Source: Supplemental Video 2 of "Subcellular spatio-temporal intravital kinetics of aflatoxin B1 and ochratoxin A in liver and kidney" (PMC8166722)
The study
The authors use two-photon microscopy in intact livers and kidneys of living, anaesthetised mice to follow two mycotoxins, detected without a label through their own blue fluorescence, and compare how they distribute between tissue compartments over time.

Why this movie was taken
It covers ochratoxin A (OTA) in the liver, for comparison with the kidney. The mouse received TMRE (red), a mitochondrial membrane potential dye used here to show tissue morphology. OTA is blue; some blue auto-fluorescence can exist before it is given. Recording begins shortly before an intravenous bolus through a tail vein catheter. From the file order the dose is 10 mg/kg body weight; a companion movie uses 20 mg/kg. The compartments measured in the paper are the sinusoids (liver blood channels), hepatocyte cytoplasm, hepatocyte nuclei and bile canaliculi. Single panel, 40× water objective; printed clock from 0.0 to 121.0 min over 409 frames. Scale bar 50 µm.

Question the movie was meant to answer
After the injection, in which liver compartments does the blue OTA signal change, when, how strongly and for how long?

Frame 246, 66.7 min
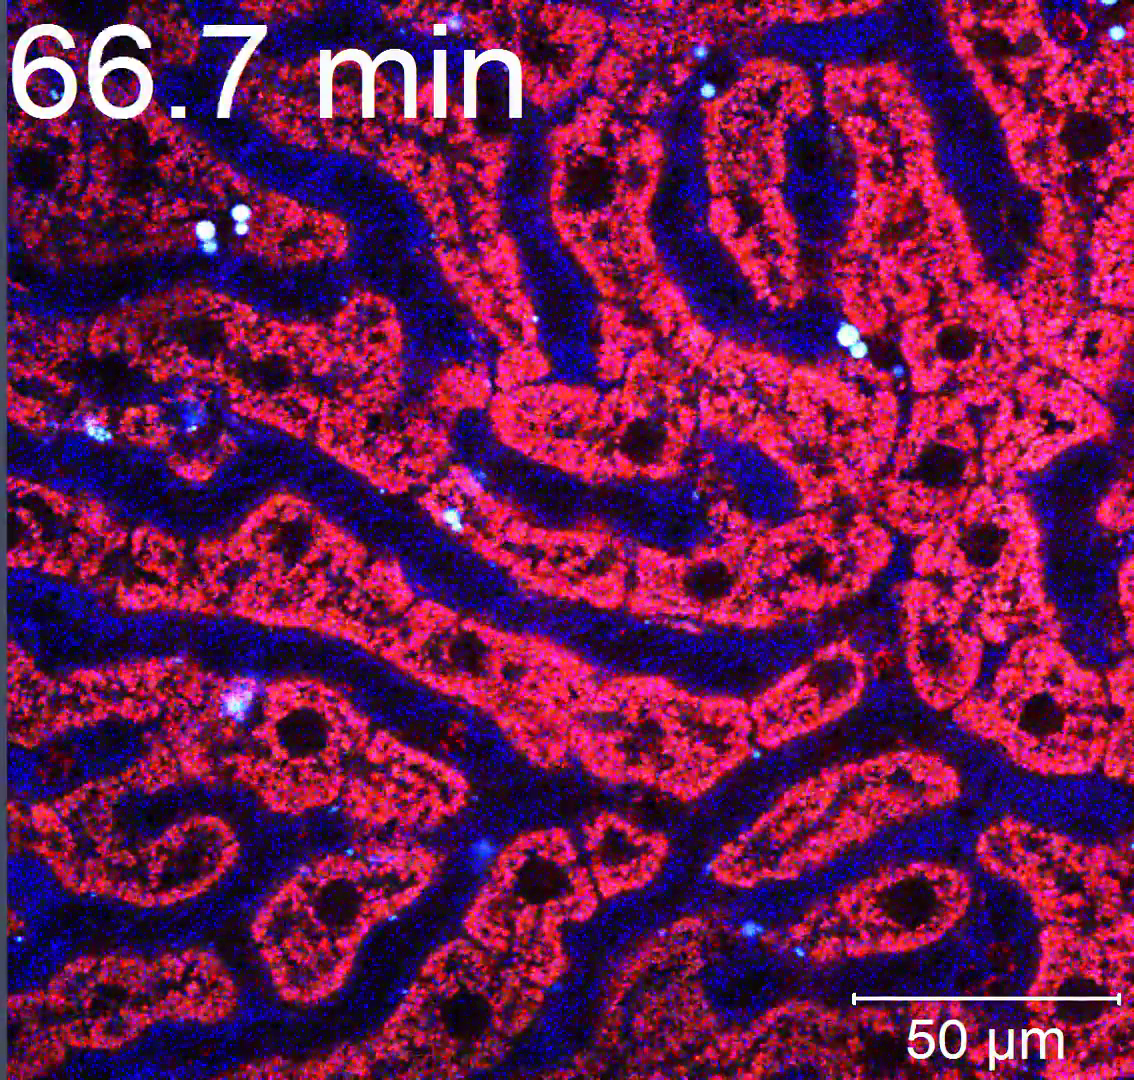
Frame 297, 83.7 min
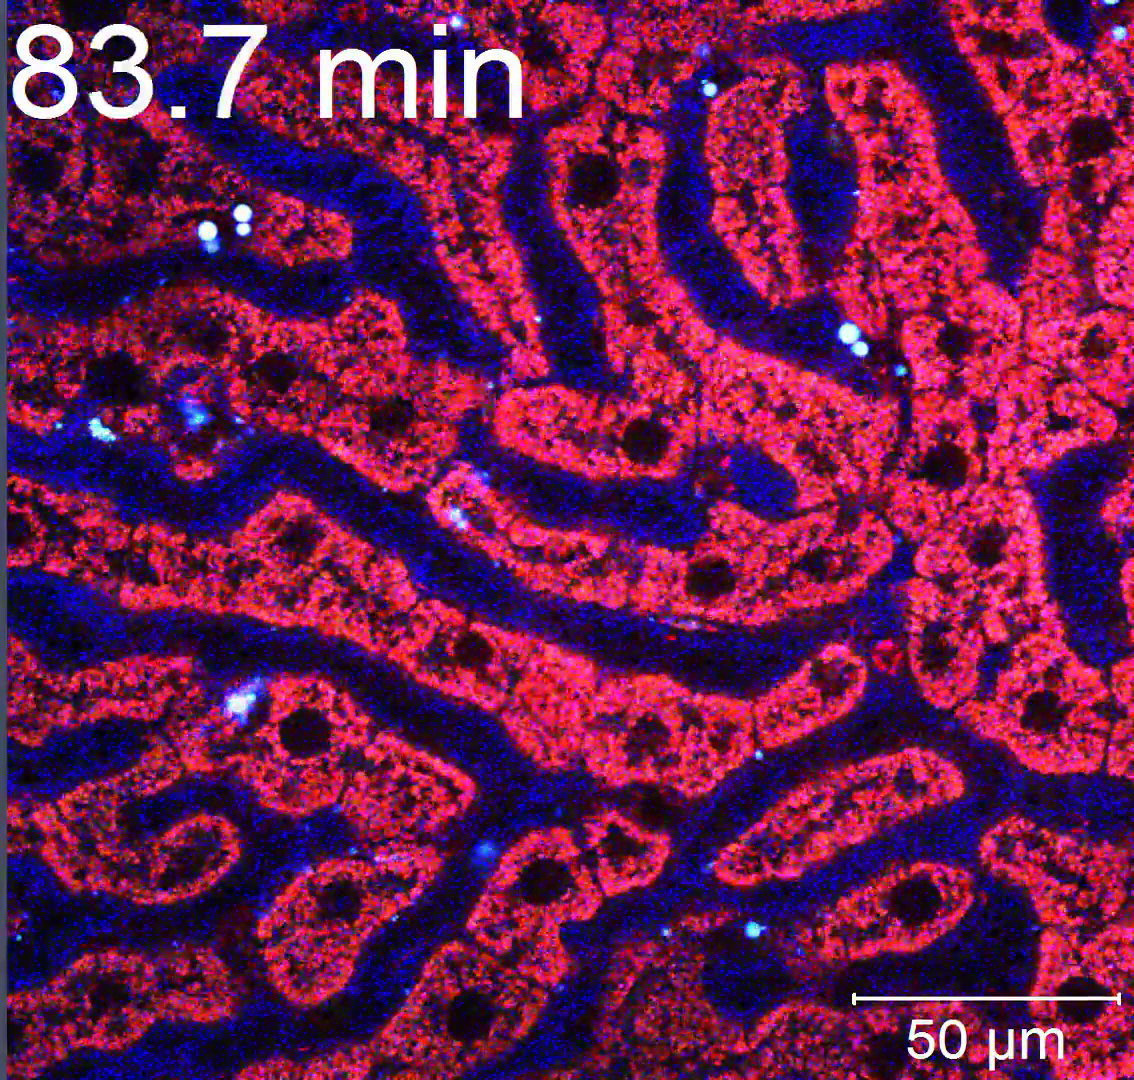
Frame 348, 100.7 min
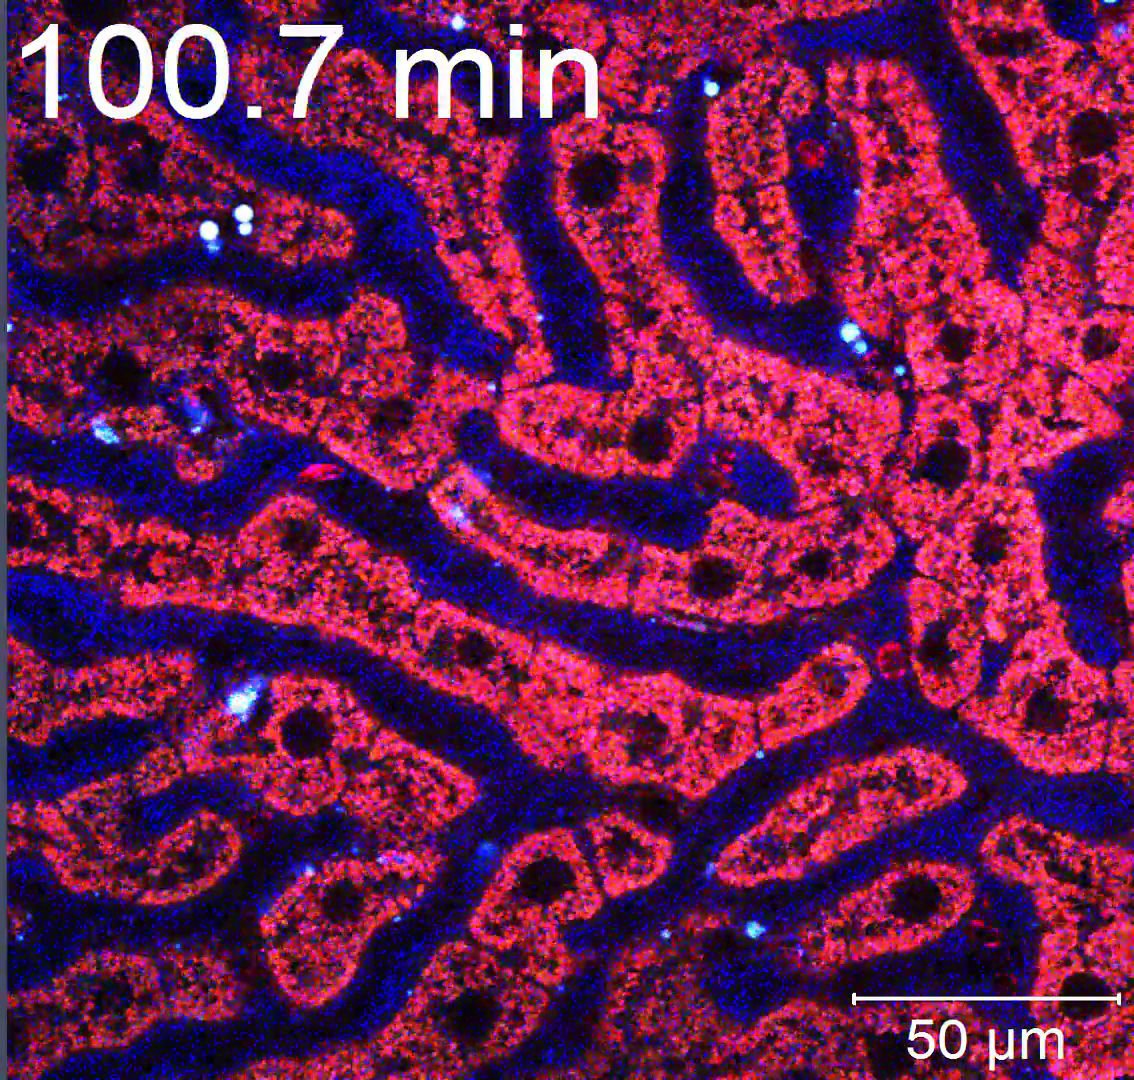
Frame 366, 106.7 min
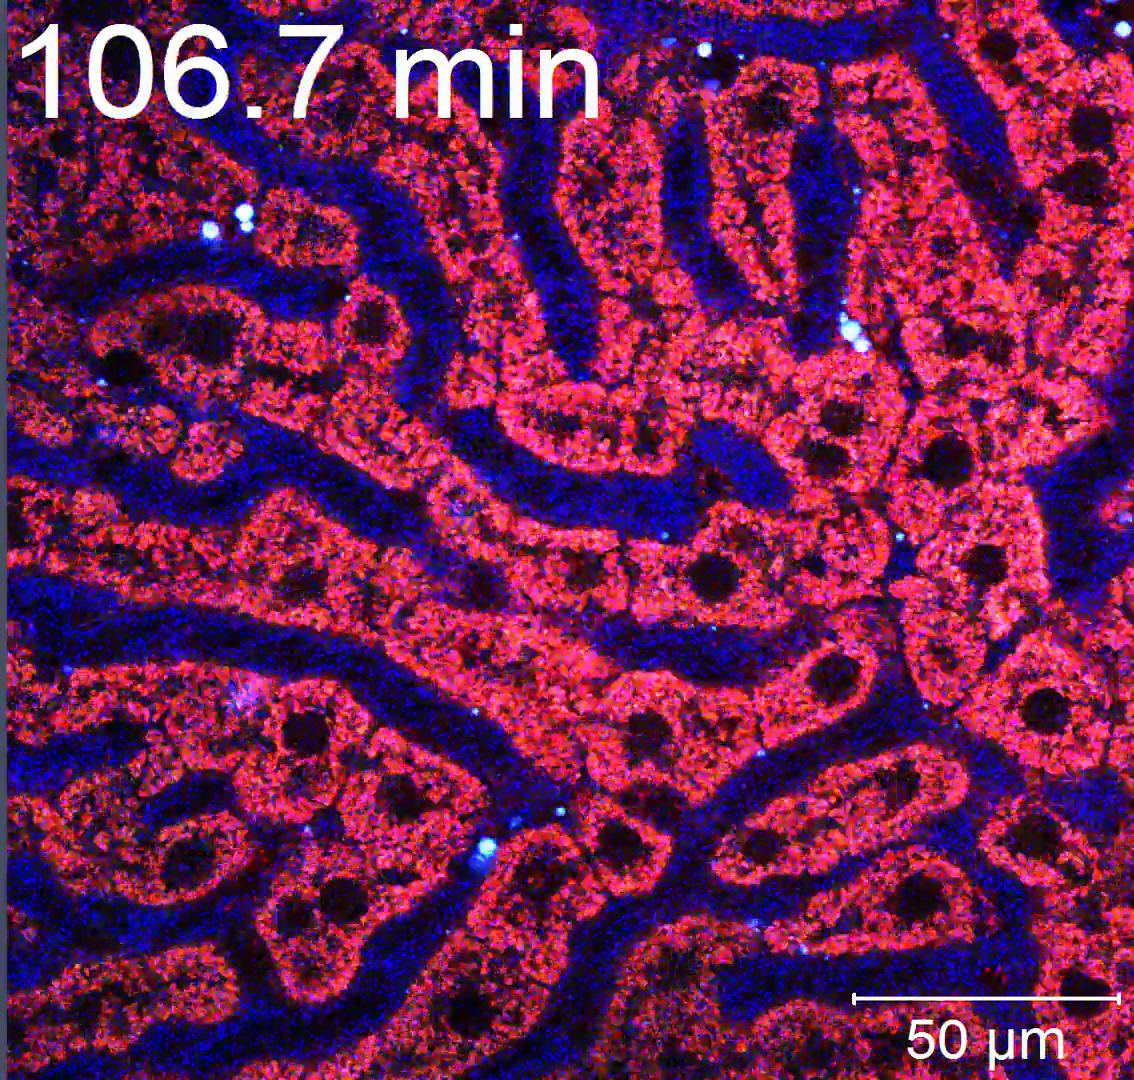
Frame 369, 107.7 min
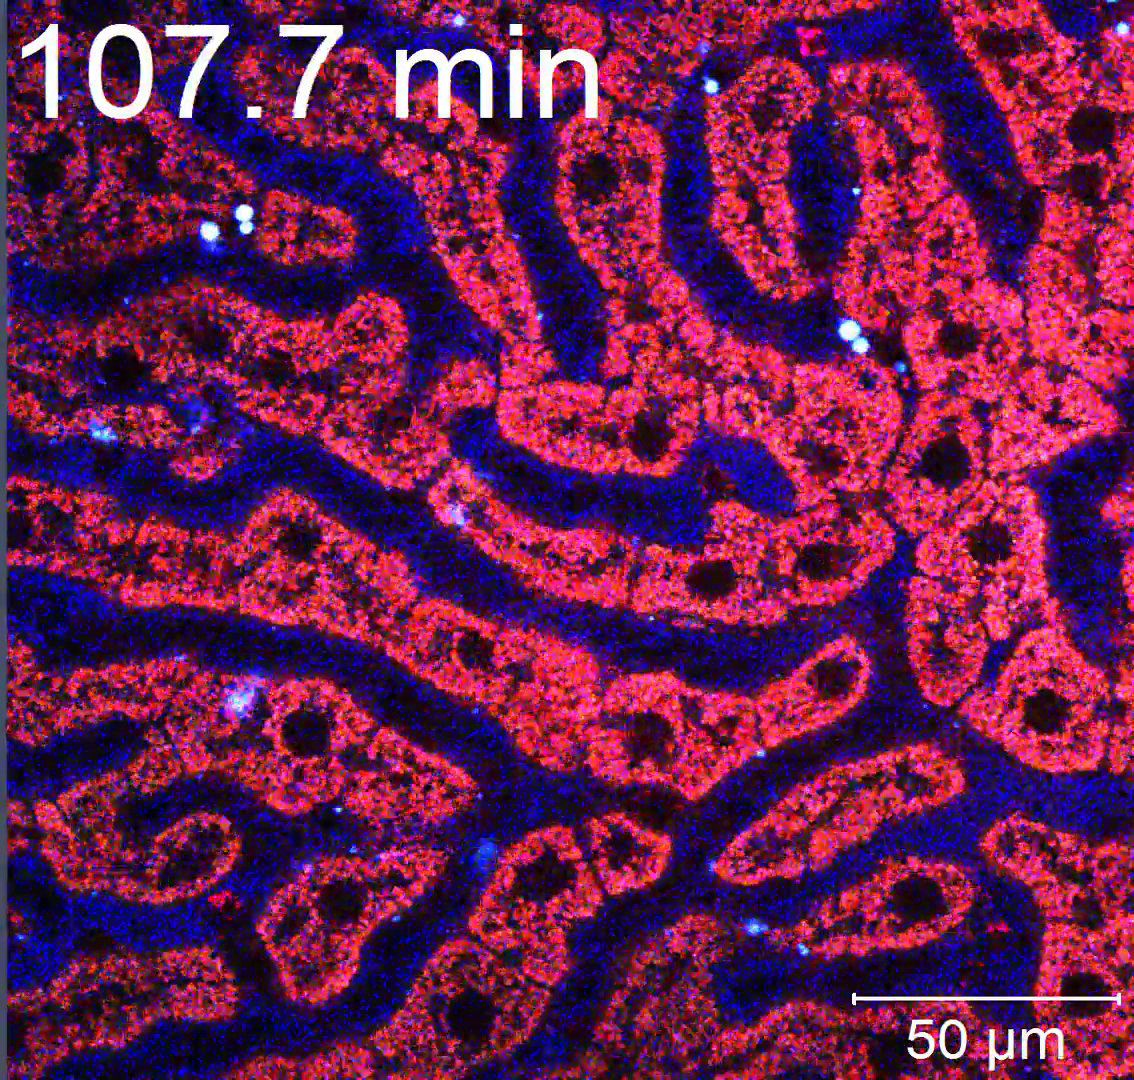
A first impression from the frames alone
Three TMRE-bright cells crawl the same route one after another, the third arresting for about 25 minutes and then resuming. Seen: cells occupy the junction at 57.0-61.0, 63.7-72.0 and 76.7-106.0 min. They creep in one direction at a few µm per minute or less. The third shows as a ring about 6 µm across at 97.7-105.3 min. Established: leukocytes crawl and arrest in liver sinusoids at such speeds. Inference: a local adhesive or chemotactic cue, or a flow-sheltered wall, favours this path. Successive use by different cells is more than chance passage would suggest, but n is three.

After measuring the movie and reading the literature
White-cell-like bodies repeatedly stall in one liver channel
In one living mouse liver, five cell-sized bodies (probably white blood cells) used one short blood-channel bridge over two hours, all leaving the same way; three of the five stalled or slowed at nearby points in it, and two of the five were already there before the toxin was given.

What cannot be tested comes first: there is no cell marker, depth stack, flow readout or adhesion block, and no null test of the shared stopping point was run. What follows is a count at one site in one mouse.

The three successive red cells are real, and the story starts earlier. In frame 1, before ochratoxin A arrives, the short bridge between two sinusoids already holds two bodies, one TMRE-dim and later visible as a hole in the blue plasma, and one TMRE-bright below it. They stay about 51 minutes and leave at frames 200-204. Three more follow: C at 56-61 min, D at 64-72 min and E at 77-106 min. Each of these enters at the top, moves toward the lower sinusoid and is gone before the next appears. E is a ring about 6 um across. Size and speeds of 0 to about 4 um/min suggest leukocytes. Focus loss does not explain the departures of the pair or C; E is absent once focus recovers; D's last frames coincide with a focus step.

Three of five stalled or slowed at nearby points: the upper resident at 10.5-13 um, E at 12-14 um for about 21 minutes, D at 14-15 um. Two of five did not: C barely slowed and the lower resident sat at about 20 um. The upper resident may simply have waited behind the lower one, so only D and E are clearly independent stops. The bridge is 1.2% of analysed lumen and holds 41% of occupancy, but the resident pair dominates that; afterwards it holds 23%, and windows elsewhere score higher. E's plasma deficit is weak in many frames.

Geometry explains the common route: the bridge is the evident in-plane link and about one cell wide. 'Along one wall' is wrong, since E's track follows the midline. Whether narrowness, queueing, chance, adhesion or flow explains the pauses is open. Width is nearly constant along the bridge and does not predict occupancy steadily elsewhere, although the narrowest class is the fullest. The toxin did not create the site; its effect on the later cells is untested.

In the 20 mg/kg movie two bodies used one segment in the same direction, a weak repeat. The aflatoxin movies were only viewed.

The source paper's text and Fig. 3 do not treat intravascular cells. Crawling and arrest in sinusoids are well known. The nearest paper found closely following neutrophils taking alternate branches; these bodies come minutes apart, so there is no conflict. Nine searches found no report of successive stalls at one sinusoid point, which cannot show absence.

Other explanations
1. One resident cell moving in and out of focus, about 4%. C, D and E each enter at the top and move to the lower mouth before the next enters; focus was stable at the first two departures. A z-stack test cannot be run. 
2. Steric lodging in a narrow tube, about 35%. For: body and lumen are of similar size, and outside the bridge the narrowest class (5-6.5 um) does have the highest occupancy (0.87). Against: the trend is not monotonic (0.87, 0.59, 0.35, 0.55, 0.69, 0.37), width is nearly flat along the bridge, and C passed. 
3. Queueing of the upper resident behind the lower one: plausible for that body, cannot explain D or E, which were alone. 
4. Chance reuse, about 20%. Site chosen because it looked striking; windows elsewhere score higher after f204; another junction (y 440, x 120) had at least two bodies. 
5. Chemotaxis, about 10%. Same direction fits, but so does drift with flow; flow direction was not measured. 
6. OTA as cause of the site, under 5%: the pair is there in frame 1. Whether OTA affected the later three is untested. 
7. Laser or anaesthesia-induced retention: cannot be excluded.

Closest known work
Nearest opened: PMC7220926 (Wang et al. 2020): at liver and lymph-node capillary bifurcations 23 of 32 consecutive neutrophil pairs took different branches, because a cell in a small channel diverts the next. Same: successive cells in narrow channels. Differs: here bodies use the same bridge, but minutes apart and without deliberate injury, so it is not a contradiction. 
PMC7527534 (opened in passages; review): iNKT cells crawl in sinusoids without directional bias and arrest when activated; effector T cells dock on platelets. Same: slow crawl and arrest. Differs: no repeated use of one point in the passages read. 
PMC6513871 (opened in passages): intravascular patrolling eosinophils in lung, few in liver. 
PMC8437435, PMC10503216 (abstract openings only): endothelial hotspots for neutrophil exit, not luminal arrest in sinusoids. 
PMC1073691 (NKT patrol): not in the open collection. 
Left as new: only the single-site description of successive stalls in one sinusoid bridge.

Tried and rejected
Whole-field red-only tracking gave 1,310 tracks dominated by wall jitter and focus changes, rejected; a joint red plus plasma-deficit detector was used instead. A first version ran out of memory. Narrowness as sole predictor of occupancy: no monotonic trend outside the bridge. Focus loss and one resident cell: not supported. Not run: formal null for the shared slow point, local (non-rigid) registration check, hand check of every detector track, measurement of the AFB1 movies.

